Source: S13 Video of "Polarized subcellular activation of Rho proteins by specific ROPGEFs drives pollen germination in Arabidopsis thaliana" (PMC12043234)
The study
The authors film living Arabidopsis thaliana pollen grains on germination medium in vitro and ask what ROPGEFs, proteins that activate the small GTPases called ROPs, do around pollen germination, and which parts of these proteins matter for where they sit in the cell.

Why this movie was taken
It tests a serine in the C-terminal region of GEF8 that can be phosphorylated. In this variant, S518A, the serine is replaced by alanine and cannot be phosphorylated. The protein is fused to the yellow fluorescent protein mCitrine, driven by the GEF8 promoter, in plants whose own GEF8 gene is deleted (gef8-cΔ1). Yellow shows where the GEF8 S518A fusion protein is; brighter means more of it. Single panel, confocal, 40x water objective, one image every 30 s, 41 frames. The printed clock runs from -15.0 to 5.0 min relative to a reference frame chosen by the authors. Scale bar 10 µm. Parts of neighbouring grains are also in view.

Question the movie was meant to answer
How is the S518A protein distributed in the pollen grain over time, and does the distribution or the grain change?

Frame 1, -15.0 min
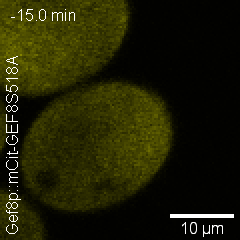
Each grain is a vegetative cell carrying the sperm cells, and on germination medium it hydrates, chooses one site at its surface and pushes out a pollen tube there. Choosing that site needs polarity. ROP GTPases at the plasma membrane switch on when a ROPGEF makes them exchange GDP for GTP, and active ROP then directs actin and secretion to that patch. In other work, wild-type GEF8 gathers at the future germination site before the tube emerges. ROPGEFs carry a catalytic PRONE domain and a variable C-terminus, whose phosphorylation is thought to relieve autoinhibition or alter partner binding. With serine 518 changed to alanine and no native GEF8, this grain tests whether phosphorylation at that residue is needed for GEF8 to reach the membrane.

At -15 min the grain is intact and ungerminated, a smooth ellipse with no bulge. GEF8 S518A is mostly cytosolic: mCitrine fills the cell diffusely, with no sharp cortical patch. It is somewhat stronger toward one end, but that broad gradient extends deep into the cytoplasm, so it may reflect where cytoplasm is densest rather than membrane recruitment. The dimmer centre and the small dark round area at the opposite end exclude the protein, probably nuclei or vacuoles. The neighbouring grains are similarly diffuse.

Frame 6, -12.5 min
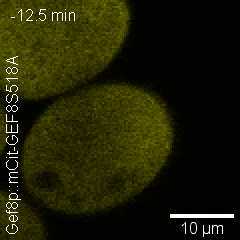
The grain is still holding GEF8 S518A in its cytosol and has not begun to germinate: its outline stays smooth, and no narrow mCitrine patch forms at the plasma membrane. The broad enrichment toward one end persists throughout these 2.5 min, with only small changes in how deep it reaches. A freely diffusing protein of this size should probably even out across a grain within a minute or so, so something must be maintaining the difference. The likeliest cause is more organelle-free cytoplasm at that end, though weak retention near a future germination site is also possible, and without a cytosolic reference marker the two cannot be separated.

The round compartment that excludes the protein stays near the opposite end, and a fainter excluded area persists along the flank, so the cell's interior has not been grossly rearranged. The larger neighbour changes more: its interior starts about 1.3 times brighter than the zone near its visible end and becomes slightly dimmer than that zone by -12.5 min, so its protein, or the cytoplasm carrying it, has moved toward that end. The missing patch in the main grain does not yet show that the variant fails to polarise, since the reference time is still 12.5 min away.

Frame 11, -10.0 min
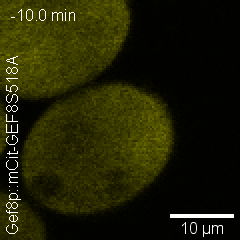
The grain remains in its pre-germination state, with GEF8 S518A still mainly cytosolic: its contour has no bulge, and the brighter end still grades into the interior without a lasting patch at the plasma membrane. A slightly brighter rim near that end at -12.0 min does not persist, so it is not evidence of stable recruitment.

The compartment at the opposite end keeps its size, about 11 µm² in section, and only flattens a little, while the excluded area on the flank becomes more distinct, probably because vacuoles or other organelles are shifting through the optical section. The larger neighbouring grain redistributes its protein reversibly: the zone near its visible end is brightest at -11.5 min, and by -10 min the interior is again slightly brighter. Because both zones are broad and the grain's overall signal barely changes, protein-rich cytoplasm probably moves between them, and no membrane patch is needed. This modestly favours uneven cytoplasm as the cause of the main grain's gradient, though weak retention at a future germination site remains possible.

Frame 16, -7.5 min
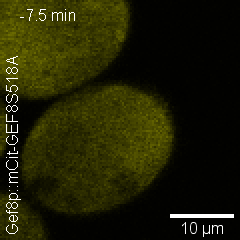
The grain is still ungerminated and keeps GEF8 S518A in its cytosol. The end with more mCitrine stays the same and still grades inward, no membrane patch forms, and the contour shows no bulge. An enrichment that holds one position for 7.5 min fits a stable difference in cytoplasmic content, though weak retention at that end is not excluded.

The interior keeps moving slowly. The protein-excluding compartment at the opposite end stays a compact oval until about -9 min, then becomes less sharply bounded and spreads from about 11 to nearly 20 µm² in section, probably as a vacuole or other organelle deforms or drifts through the optical plane.

The larger neighbour rebuilds its interior enrichment, from about 1.1 to 1.2 times the zone near its visible end. A small mCitrine spot appears just inside its edge at -7.5 min, but one frame cannot distinguish recruitment to the membrane from a passing cytoplasmic accumulation.

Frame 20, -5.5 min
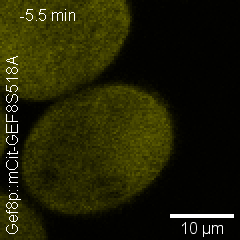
The grain is still ungerminated and keeps GEF8 S518A mainly in its cytosol, with the same end enriched, a smooth contour and no lasting patch at the plasma membrane. A faint brightening along the shoulder of that end at -5.5 min is no stronger than earlier rim flickers, so it does not yet indicate recruitment.

The cell's interior is still being rearranged slowly. The protein-excluding compartment at the opposite end draws back into a compact dark area by about -6 min, and the one on the flank stays distinct but changes outline. This reversible change fits a vacuole or other organelle deforming or drifting through the optical plane, and it shows the cytoplasm is mobile while the mCitrine gradient holds.

In the larger neighbour, the edge spot has faded by -5.5 min, which favours a passing accumulation over a stable membrane domain. Its interior enrichment has also softened, so cytoplasmic gradients in these grains can relax within minutes without germination.

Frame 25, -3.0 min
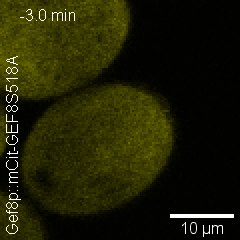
The grain is still ungerminated 3 min before the reference time, and GEF8 S518A remains mostly cytosolic. The enriched end has not moved, and its mCitrine still grades into the interior without sharpening into a membrane patch. A faint irregularity appears along that end's shoulder at -3.5 to -3.0 min, but it is too small to call a bulge.

Organelles are still moving through the cytoplasm. The excluded area on the flank is clear until about -4 min and has nearly filled in by -3 min, while the compartment at the opposite end becomes darker, better defined and larger again, from about 11 to 17 µm² in section. Probably one vacuole or other organelle is leaving the optical plane as another enters it. The enriched end outlasts these changes, so the flank compartment alone does not create the gradient.

In the larger neighbour, the zone near its visible end brightens for a second time, strongest at -5 to -4.5 min and about 6.5 min after the first. It then fades slowly, and by -3 min interior and edge are nearly equal. Its protein distribution is therefore shifting reversibly, and perhaps rhythmically, without settling into a stable membrane domain.

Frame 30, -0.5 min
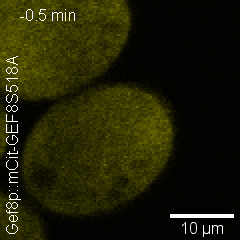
The grain reaches 0.5 min before the reference time ungerminated and with GEF8 S518A still mainly cytosolic. The same end stays enriched, but its mCitrine grades inward; a slight brightening of its rim around -2 min does not build into a membrane patch. The irregularity noted on that end's shoulder has not grown into a bulge, so it was not the start of a tube. In the study's wild-type GEF8 movie the rim near the germination site brightens in passing phases, clearly at -15 to -12 min and briefly near -2.5 min, and is not prominent in the last minute. A missing patch at this moment therefore says little by itself; more telling is that no rim phase of that strength has appeared here since -15 min. Whether this grain germinates has still to be seen.

Organelles keep moving: the flank compartment reappears by -2.5 min and looks like two or more small excluded areas by -0.5 min, while the one at the opposite end enlarges to about 23 µm² in section, twice its size at -5.5 min. Vacuoles drifting or changing shape would probably do this. The larger neighbour swings back to interior enrichment, strongest at -1.5 min, and small excluded areas begin to show near its visible end.

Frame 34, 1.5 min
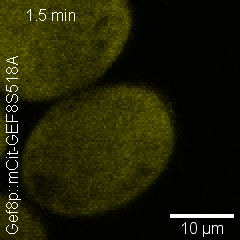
The grain may be just starting to push out at the shoulder of its enriched end, still without concentrating GEF8 S518A at the membrane there. From about 0.5 min this shoulder is fuller by roughly 0.4-0.5 µm, and the strongest mCitrine shifts from the pole toward it as the pole itself dims. The signal still grades inward, so cytoplasm moving into a yielding wall region probably explains it better than membrane recruitment. The change is small, and only continued growth would make it germination.

Passing the reference time without a patch is consistent with poor recruitment of this variant, though weak or passing retention would be hard to see here. The flank compartments are clearest at 0.5 min and then fade, so organelles remain mobile. In the larger neighbour, small excluded areas become distinct near the visible end while its interior dims and the zone near that end brightens, the third such swing toward this end. The bright strip outside the excluded areas is therefore probably both cytoplasm squeezed past them and protein-rich cytoplasm moving in, with no sign of a membrane domain.

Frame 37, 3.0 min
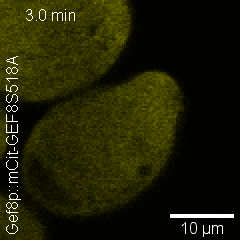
The grain pushes out a bulge at the shoulder of its enriched end, without building a GEF8 S518A patch at the membrane first. The shoulder swells slowly to about 0.9 µm by 2.5 min, then within one 30 s interval the wall there gives way into a broad dome that rises a further 3 µm, close to 4 µm beyond the original outline. Slow swelling followed by such a jump probably means turgor drives cytoplasm through a wall site that has been weakening, rather than gradual tip growth. The wild-type GEF8 grain in the study also swells slowly and then jumps. The dome could start a tube or precede bursting, but no contents are leaking.

mCitrine fills the dome as diffuse cytosol, slightly brighter inside the tip but without a distinct rim. At the opposite end the protein-excluding area has already stretched into a crescent by 2.0-2.5 min and widens a little more with the bulge. It is probably a vacuole, since in other Arabidopsis pollen a vacuole enlarges opposite the germination site (PMC4404733). The bulge forms beside the most enriched region, so the gradient may mark cytoplasm polarised toward this end.

The reference frame fits the last one before the slow swelling, with rapid emergence almost 3 min later. Bulging says little about S518 itself, because a grain lacking GEF8 also forms a bulge in the study's calcium-reporter movie.

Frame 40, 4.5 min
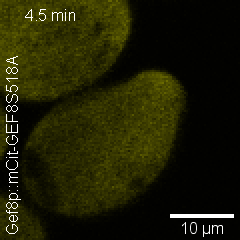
The grain holds its new bulge and enlarges it only slowly, by about 12% in section area over 1.5 min, so the fast yielding of the wall has given way to controlled expansion. The side of the dome away from the larger neighbour advances by roughly 0.5 µm while its top barely moves. No contents escape, which weakens the bursting alternative and favours an emerging pollen tube, probably because new wall material now balances turgor. In other Arabidopsis pollen, germination also starts with a slow, rounded bulging phase of about 12 min before rapid tip growth, and some bulges stop there (PMC4404733), so sustained elongation is still unproven.

GEF8 S518A remains cytosolic but gathers more inside the tip: the cap sharpens by 3.5 min, weakens at 4.0 min and returns at 4.5 min. It fades inward over several micrometres and lacks a sharp rim, so it probably reflects dense cytoplasm filling the young tip, though weak membrane association could be hidden within it.

The protein-excluding crescent persists at the opposite end, while the small flank compartment disappears and a similar one appears nearer the edge. Vacuoles or other organelles therefore probably remain mobile, with protein-rich cytoplasm kept toward the bulge.

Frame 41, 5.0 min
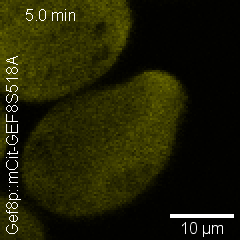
The young bulge barely expands in this last 30 s, but the grain's interior reorganises quickly behind it. The protein-excluding crescent at the opposite end largely fills with dim mCitrine, while a broader dim region spreads along the side facing the larger neighbour. A brighter band now runs from the bulge along the other side toward the grain's base. Probably a vacuole or other organelle has left the optical plane and cytoplasm has streamed in, though the frames do not show flow direction.

GEF8 S518A is strongest inside the tip but still grades into the cytosol without a sharp rim. Two minutes after emergence the bulge averages about 1.3 times the grain's centre, against about 1.9 times at the same stage in the study's wild-type GEF8 grain, whose tube has also grown far more. Over the whole movie this grain formed a bulge with no clear membrane patch beforehand. That is consistent with S518 phosphorylation aiding GEF8 recruitment, but single grains cannot establish it. Other ROPGEFs may have supported bulging, and sustained tube growth remains unseen.

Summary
A pollen grain germinates by choosing one surface site, where ROPGEFs activate ROP GTPases that direct actin and secretion, while turgor drives the wall outward. In other work, wild-type GEF8 gathers at that site before the tube emerges. Here, from -15 to about 0 min, the grain stays ungerminated and holds GEF8 S518A mainly in its cytosol. One end is broadly enriched, but the mCitrine grades inward without a lasting membrane patch. Protein-excluding compartments, probably vacuoles or other organelles, shift meanwhile, and the one at the far end roughly doubles in section between -5.5 and -2 min. From about 0.5 min the shoulder of the enriched end swells slowly, to about 0.9 µm by 2.5 min. By 3.0 min it has jumped a further 3 µm into a dome, probably as turgor overcomes a weakened wall. The dome then enlarges slowly without leaking, consistent with an emerging tube. The protein gathers inside the tip as a diffuse, fluctuating cap from about 3.5 min, and by 5.0 min the grain's interior has rearranged behind it.

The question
The movie answers this clearly for this grain's visible behaviour, but only partly for the role of S518. GEF8 S518A stays mainly cytosolic, with a broad bias toward one end (-15.0, -7.5 and -3.0 min) and no stable membrane patch before the bulge. The grain does change: a bulge is present at 3.0 min, and by 5.0 min it averages about 1.3 times the grain's centre, without a sharp rim. In the study's wild-type GEF8 movie, the rim near the germination site brightens in passing phases before emergence, and the young tube reaches about 1.9 times the grain's centre at the same stage. The contrast fits S518 phosphorylation aiding recruitment of GEF8. The broad gradient itself does not separate the two proteins, since the wild-type grain has one of similar strength. Bulging does not test S518 either, because a grain lacking GEF8 also bulges in the study's calcium-reporter movie. These are single grains, and weak membrane association could be hidden.

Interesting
1. The end enriched in GEF8 S518A at -15 min is the end that bulges 18 min later, although the bulge forms at its shoulder, several micrometres from the brightest region. The cytoplasm may be polarised early, or the variant may be weakly retained there. One grain could match by chance, and the neighbour showed gradients without germinating. Ratio imaging against a free cytosolic fluorophore, plus photobleaching recovery, across many grains would test this.

2. The wall creeps outward for about 2 min, yields within one 30 s interval, then expands slowly. This could be progressive wall weakening, turgor release and then reinforcement. I am confident of the timing, not the mechanism. Faster imaging with wall stains, and changes in medium osmolarity, would test it.

3. In the larger neighbour the protein swings between the interior and the zone near its visible end, with the end brightest near -11.5, -5 and 3 min, while its overall signal changes far less. This may be rhythmic movement of cytoplasm or organelles before germination. In other Arabidopsis pollen, vesicles gather transiently beneath the future germination site in the 20 min before emergence (PMC4404733). Three swings in one grain do not prove a rhythm, and the main grain's gradient varies weakly in step, so a shared focus drift is not excluded. Longer three-dimensional imaging with vesicle and vacuole markers, with and without latrunculin B, would test it.

